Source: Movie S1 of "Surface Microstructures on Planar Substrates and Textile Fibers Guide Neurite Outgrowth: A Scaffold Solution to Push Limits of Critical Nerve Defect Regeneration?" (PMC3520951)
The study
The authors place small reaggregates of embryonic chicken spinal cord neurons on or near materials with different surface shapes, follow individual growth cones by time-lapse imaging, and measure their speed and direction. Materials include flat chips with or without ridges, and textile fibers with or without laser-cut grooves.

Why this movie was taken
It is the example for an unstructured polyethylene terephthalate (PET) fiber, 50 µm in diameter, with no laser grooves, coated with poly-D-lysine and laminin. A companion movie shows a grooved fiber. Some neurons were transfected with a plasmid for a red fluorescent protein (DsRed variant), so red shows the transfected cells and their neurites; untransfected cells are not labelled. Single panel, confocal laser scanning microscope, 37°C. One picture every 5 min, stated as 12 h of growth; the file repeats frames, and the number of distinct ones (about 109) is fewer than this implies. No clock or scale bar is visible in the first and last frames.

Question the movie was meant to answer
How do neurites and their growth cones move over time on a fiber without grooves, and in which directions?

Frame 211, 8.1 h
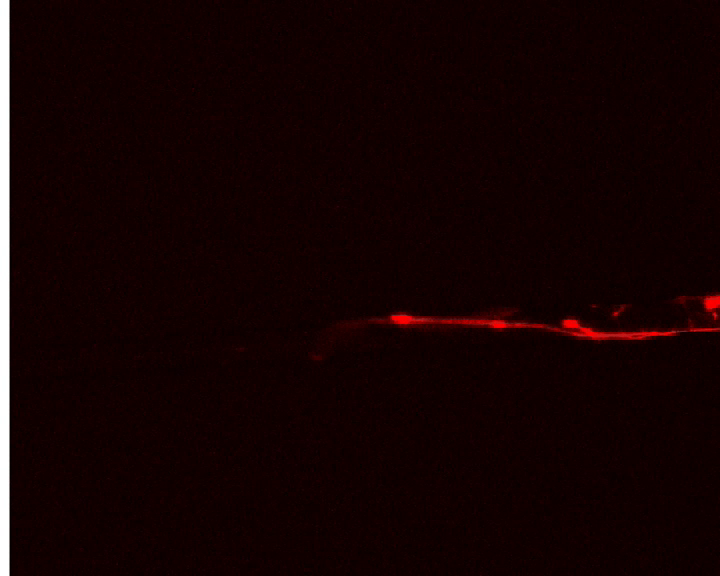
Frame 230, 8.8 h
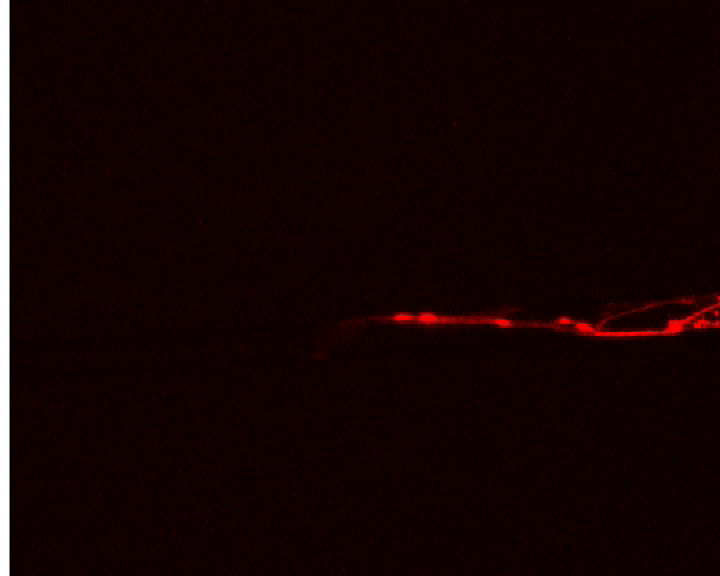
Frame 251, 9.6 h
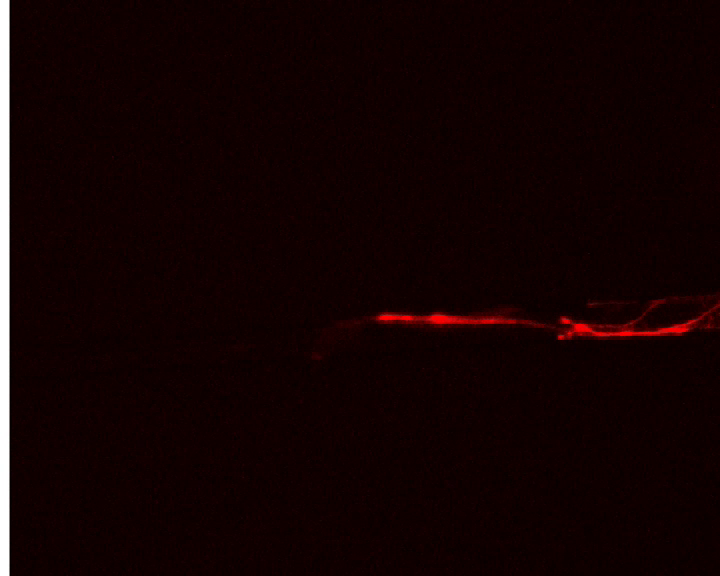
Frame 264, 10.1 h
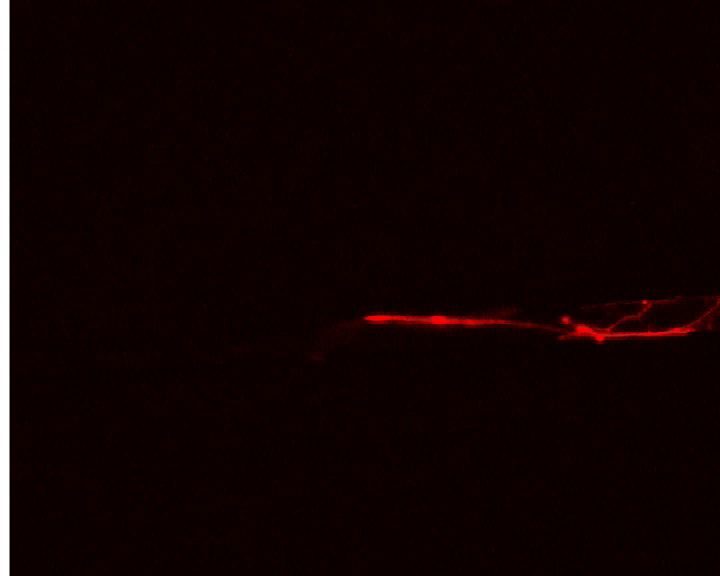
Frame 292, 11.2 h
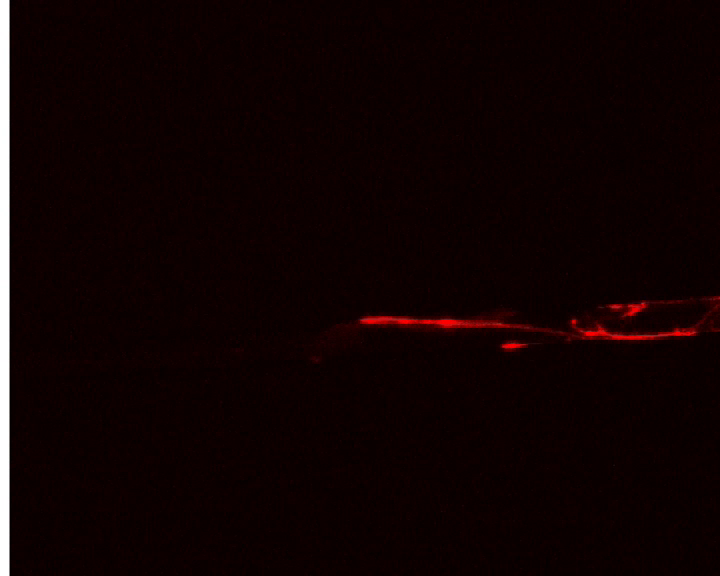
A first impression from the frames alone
The main shaft's original rear segment fades and a slanting link to the second neurite takes its place. Frames: until about 7.9-8.1 h the main shaft runs straight along the fiber to the field edge. After the large body crosses at 8.2-8.8 h, a bright slanting process links the shaft to the second neurite's line. The old straight segment and its spike break into faint patches and are hardly visible by about 9.9 h. By the end the bright shaft stops short of the field edge with only a thin link. The notes call the body a joining growth cone but do not explain this loss. Inference: the rear shaft may have detached and been pulled or zippered onto the slanting process, lifted out of focus, thinned, or been severed. Severing is least supported, since a growth cone near the knob extends later, although that one could belong to another neuron. Re-routing of an established shaft by a later arrival would be notable.

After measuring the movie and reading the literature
Leading neurite's rear withdraws as another arrives
In one event on a plastic fiber, the rear stretch of a leading neurite, already thinning and sliding back, lost its bright connection to the field edge around the time a second growth cone landed on it, and the newcomer's own tail is the slanting link that remains.

Whether the neurite really broke cannot be tested here: there is no z-stack, no cell body in view, and the file is heavily compressed. The test of cause came out against it: of three arrivals on or beside an established shaft in two movies, one was followed by loss of the shaft behind it.

What is seen is one event. A leading neurite creeps along a smooth PET fiber, its shaft running straight to the right field edge. A second growth cone enters on the upper neurite's line, turns down and lands on the shaft about 27 px from the edge (frames 205-220). Over the next pictures the shaft behind the landing point falls from 138-190 grey levels to about 36. Three 8-px bins there keep 0.26-0.50 of their signal, while all 14 bins ahead keep at least 0.82. Bleaching, drift and repeated frames do not explain so local a loss.

The first reader's leading idea, an old shaft re-routed onto the slanting process, is poorly supported. The slant is the newcomer's own tail, drawn out before it touches. The old segment shifts about 6 um toward it but remains a separate line until it fades. Instead a bright end at the landing site moves back toward the soma side at about 29-37 um/h, with an emptying gap behind it, then fades near x=709. That looks like withdrawal of a stump, which the reader ranked lowest.

The landing was not the start of it. The shaft there had thinned from 228 to about 86 levels, and a spike on it had been moving back for at least 85 minutes, at about half the later speed. I infer a failing, tensioned neurite; the landing may have finished it or merely coincided.

Several measurements do not help this reading. The leading tip slows after contact, but 10 of 41 earlier windows were as slow. The signal ahead levels off, but from before contact. Another stretch, x 540-570, also dims without a landing. Faint signal remains at the old position late on, so a thinned or out-of-plane thread remains possible at about 30%.

Fig. 3C shows the before and after without comment, and the PET50 plots pool velocities. Shaft zippering (PMC5478281) and axon breakage (PMC10328508) are known. Only the single coincidence of a withdrawal with a landing is left as new.

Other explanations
1) Still continuous but thinned or tilted out of the confocal plane (about 30%). For: 5-px sideways shift, faint late signal, another stretch (x 540-570) that dims while the shaft stays traceable, curved fiber. Against: a bright end moves steadily back with an emptying gap.
2) The bright end is a piece of the arriving cone that turned back or retracted (about 10%). For: brightness at this spot jumps from 100 to 229 at the touch, and cone and bulb look like two halves at frames 223-226. Against: does not explain loss of the segment.
3) Re-routing or zippering of the old shaft onto the slant, the first reader's lead idea (about 3%). For: small upward shift. Against: slant is formed behind the cone before touch, and two lines remain.
4) Segment was always another neurite (about 2%). Against: continuous with the leading shaft from frame 1.
Bleaching, drift and repeated frames as sole cause: excluded by the bin test, the static streak and use of distinct pictures only.

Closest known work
Nearest opened: PMC5478281 (keyword passages), olfactory axon shafts zipper and unzipper under tension. Same: shafts interact mechanically behind growth cones. Differs: axons stay intact there; here a rear shaft withdraws and no merging is seen.
PMC10328508 (keyword passages), Drosophila motor axons lacking Perlecan break and synapses retract. Same: breakage and withdrawal. Differs: mutant, in vivo, no arriving cone.
PMC8843091 and PMC4624864: openings only; zippering in C. elegans, and growth-cone traction.
Bulb-tipped withdrawal of broken neurites is established knowledge. What is left as new is only the coincidence, once, of a withdrawal with a landing; ten title-and-abstract searches found no such case.

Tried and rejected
Re-routing onto the slant. Bleaching. Drift: vertical within about 0.5 px from frame 76, horizontal about 2 px and once 3.9 px at frame 245 in the sampled frames. Tip stall as evidence of severing: 10 of 41 earlier windows as slow. Signal plateau as evidence: starts before contact. Contact as trigger of the backward motion: motion precedes contact. First crop cut off the upper neurite, redone.

